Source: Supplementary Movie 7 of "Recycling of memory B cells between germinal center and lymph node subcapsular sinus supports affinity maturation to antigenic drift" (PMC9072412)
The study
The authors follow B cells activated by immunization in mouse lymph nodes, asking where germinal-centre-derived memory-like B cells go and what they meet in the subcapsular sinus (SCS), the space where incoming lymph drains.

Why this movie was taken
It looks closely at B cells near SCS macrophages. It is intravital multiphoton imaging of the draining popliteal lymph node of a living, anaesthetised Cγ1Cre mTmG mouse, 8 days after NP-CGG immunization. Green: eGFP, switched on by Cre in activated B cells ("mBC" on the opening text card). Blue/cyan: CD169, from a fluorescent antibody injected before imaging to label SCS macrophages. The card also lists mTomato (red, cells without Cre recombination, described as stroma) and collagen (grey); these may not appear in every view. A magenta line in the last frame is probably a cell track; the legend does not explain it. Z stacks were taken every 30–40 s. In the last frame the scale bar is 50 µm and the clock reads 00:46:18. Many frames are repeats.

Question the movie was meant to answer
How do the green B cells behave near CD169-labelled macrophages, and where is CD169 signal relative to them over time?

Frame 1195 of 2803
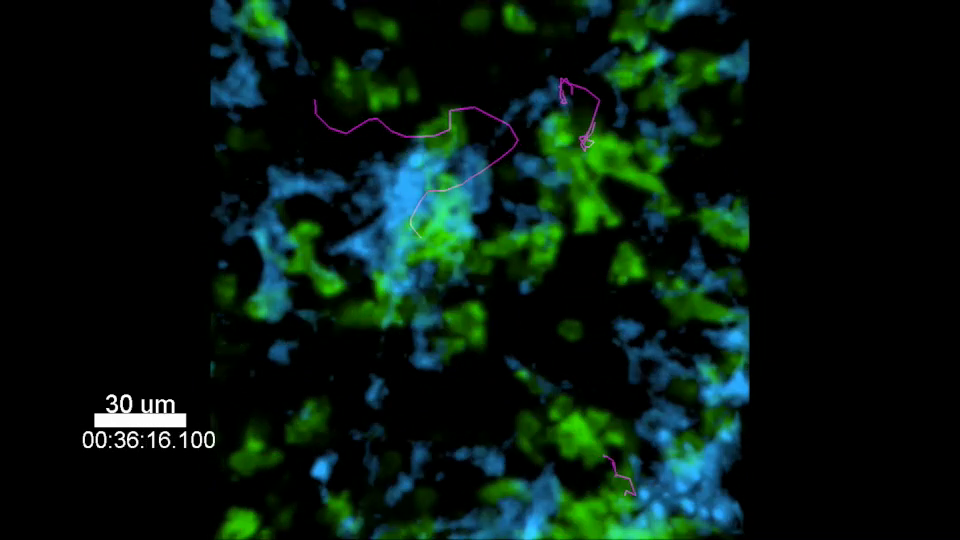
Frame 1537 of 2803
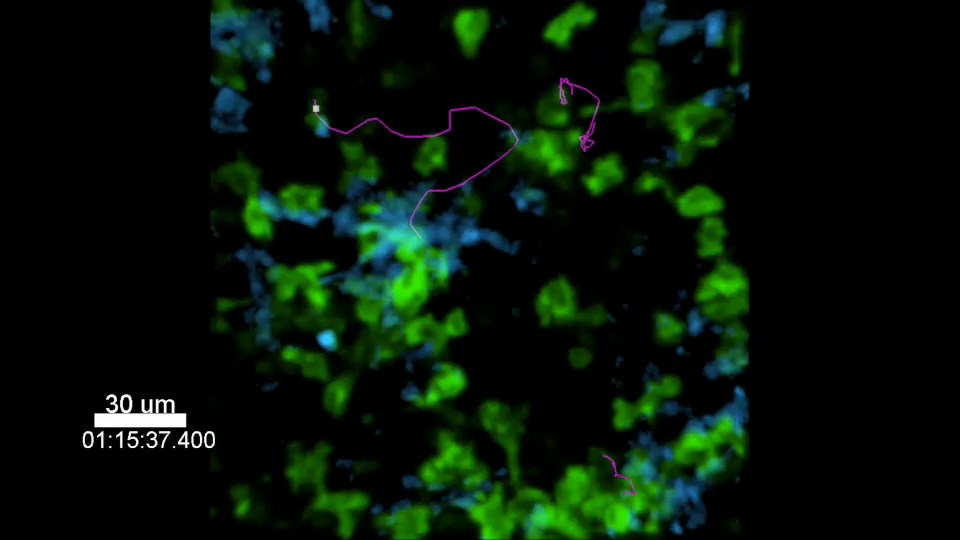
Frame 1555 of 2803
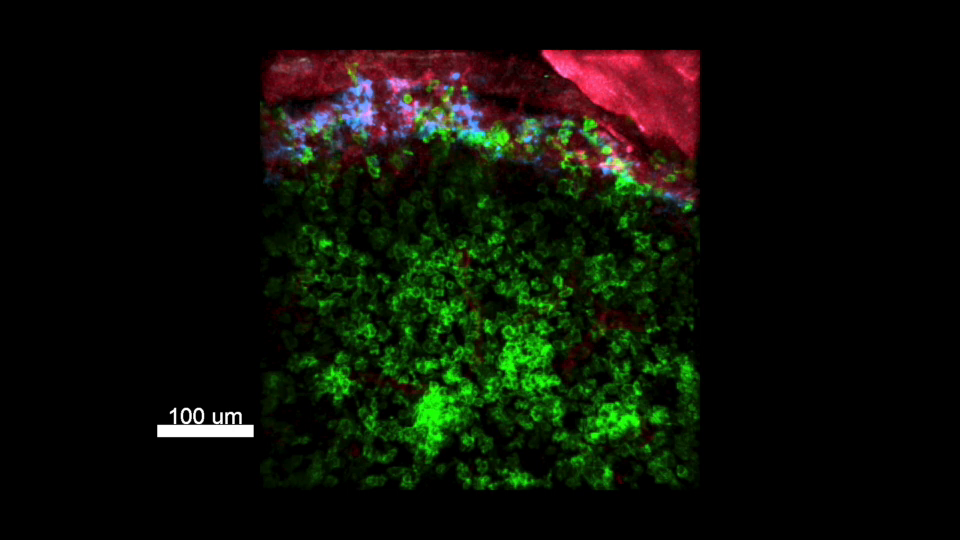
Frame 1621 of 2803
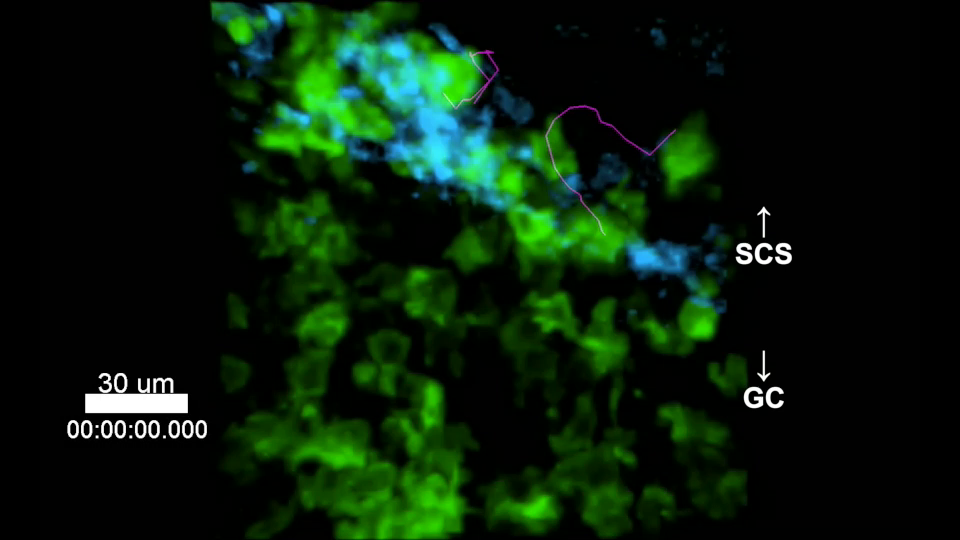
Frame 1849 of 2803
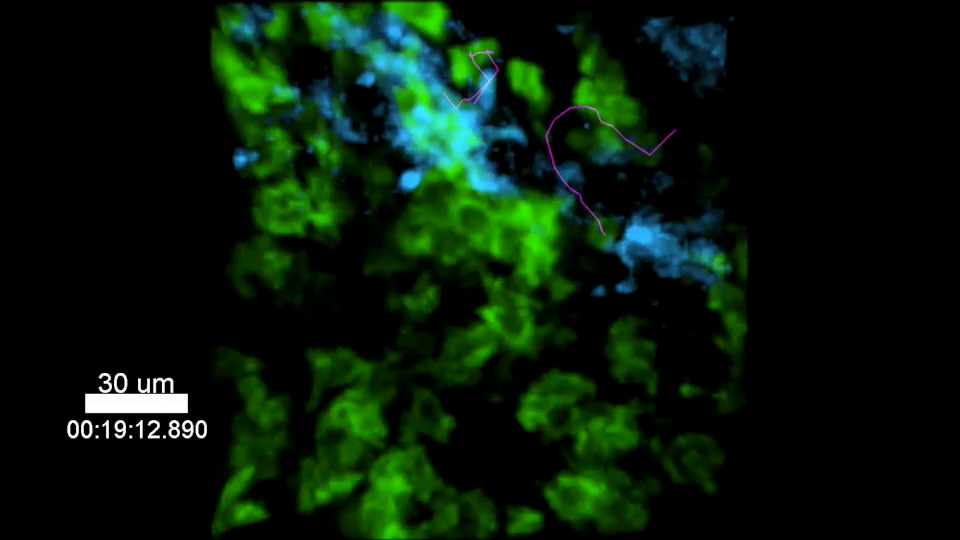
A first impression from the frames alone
CD169 piece is drawn out on a strand, then rounds up with no clear eGFP-positive puller. Seen: a compact piece leaves the mass, stays tethered for minutes, then rounds up as if the strand broke, and is still compact and bright at frames 1512 and 1537. No eGFP rim clearly encloses it. Inference: an unlabelled cell (a naive B cell, T cell or myeloid cell) could be pulling, or the macrophage could be retracting or shedding by itself. Either would mean that release of macrophage membrane is not specific to activated B cells.

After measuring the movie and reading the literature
Macrophage scrap pulled out, green puller not excluded
In one event, a bright fragment carrying the macrophage marker CD169 is drawn about 20 µm from a macrophage cluster on a thinning strand and rounds up when the strand fades, but signal from activated B cells lies along its path during the pull, so the claim that no labelled B cell pulled it is not safe.

The two decisive tests cannot be run: the mTomato channel and the raw depth stacks are not available for this event. What follows describes one fragment in one field.

Near the floor of the lymph node sinus, a bright CD169-positive fragment leaves a macrophage cluster, trails a strand, and ends as a round speck. This is seen. It travels about 22 µm in 4.6 minutes, stretches to more than twice as long as wide, and rounds as the strand fades, while the field drifts about 1.4 µm.

Two parts of the first reading need correcting. The fragment does not originate at that corner. The same compact spot can be followed for about 11 minutes beforehand around the side of the cluster, so it was already distinct before it was drawn away.

Nor is the absence of a green puller established. No green rim surrounds the fragment, but the tracked cell that clearly carries a CD169 piece does not enclose it either; its piece trails behind a dim green body. Here, green fills the strip ahead of the fragment in 7 of 7 travel frames and 0 of the next 3, and does so only on the leading side. Of 903 relocated trajectories with similar green in the strip, 0.11% matched all features. That comparison was designed after looking.

Several measurements weaken this. Average green around the fragment is ordinary. The bright green cell sits 9-10 µm ahead rather than touching. The green link has gone by frame 1496, slightly before the recoil. The fragment later drifts outward again without continuous green at first. In a projection sampled every 46 seconds, overlap in depth could imitate a link. Attachment and cause are therefore inferred.

An unlabelled cell, or shedding by the macrophage, remains possible. Fig. 5c includes red at matching times; a cyan spot sits at the predicted edge position with no obvious red body, but half the surroundings is cut off. Movie 5 and Supplementary Fig. 7, apparently this field with red, end before the event.

The paper reports CD169 material on some activated B cells and marks a different cell. Gray et al. already described such material on innate-like T and NK cells, but did not see acquisition live, and a reviewer raised this. What is left as new is the strand and recoil of one fragment.

My verdict is a genuine strand-and-release event, about an even chance of being a failed capture by an activated B cell. It does not show that release is non-specific.

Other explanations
1. Unlabelled puller (mTomato-positive B, T, innate-like or myeloid cell), about 0.2. FOR: no eGFP rim; dark holes of roughly cell size beside the piece at 1491-1501; later outward movement without continuous eGFP; innate-like lymphocytes carry CD169 blebs in suspensions. AGAINST: eGFP ahead coincides with the main travel. In Fig. 5c panels that include red, no obvious red body is beside the spot at 01:07:08 and 01:14:04, but half its surroundings is cropped and red is faint.
2. Self-driven: the macrophage sheds or extends a process, or the piece is a separate dying or mobile CD169-bright body, about 0.25. FOR: much brighter than nearby processes; already compact and moving 11 min earlier; shrinks, rounds and still moves after the strand fades. AGAINST: elongation with a thinning strand and recoil look like traction (inference).
3. Drift, focus or display artefact, about 0.05. AGAINST: displacement is about 15 times field drift. Saturation does hide intensity changes, and leaving the focal depth could mimic strand fading.

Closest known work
Nearest: PMC3365896 (Gray 2012; opened, passages read): CD169 membrane blebs on innate-like T and NK cells, so acquisition is already known not to be confined to activated B cells. Differs: they did not see acquisition by migrating cells in live imaging and favoured tissue preparation as the cause.
PMC5017864 (Zhang 2016; opened, passages read): such blebs depend on CD169 and are thought to form at dissociation; no live strand event in the passages read.
PMC9072412 (source; opened): live CD169 material trailing eGFP-positive cells; same recording, different piece marked.
PMC11331050 (abstract in search only, a check, not opened): macrophage-B cell synapses in culture.
Left as new: only the visible strand, fading and recoil of 1 fragment in living tissue.

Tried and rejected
Field drift as the cause: too small. eGFP averaged in a ring: does not separate the piece (64th-82nd percentile of random sites) from the positive control (45th-96th), so uninformative and not support for a puller. First relocated-trajectory null: not density matched; replaced by a check. mTomato check: channel not shown in this section; Movie 5 and Suppl. Fig. 7 end too early; Fig. 5c crops half the surroundings. Automatic census: recovered this piece and its earlier phase but missed the tracked control, so it gives no frequency or absence.

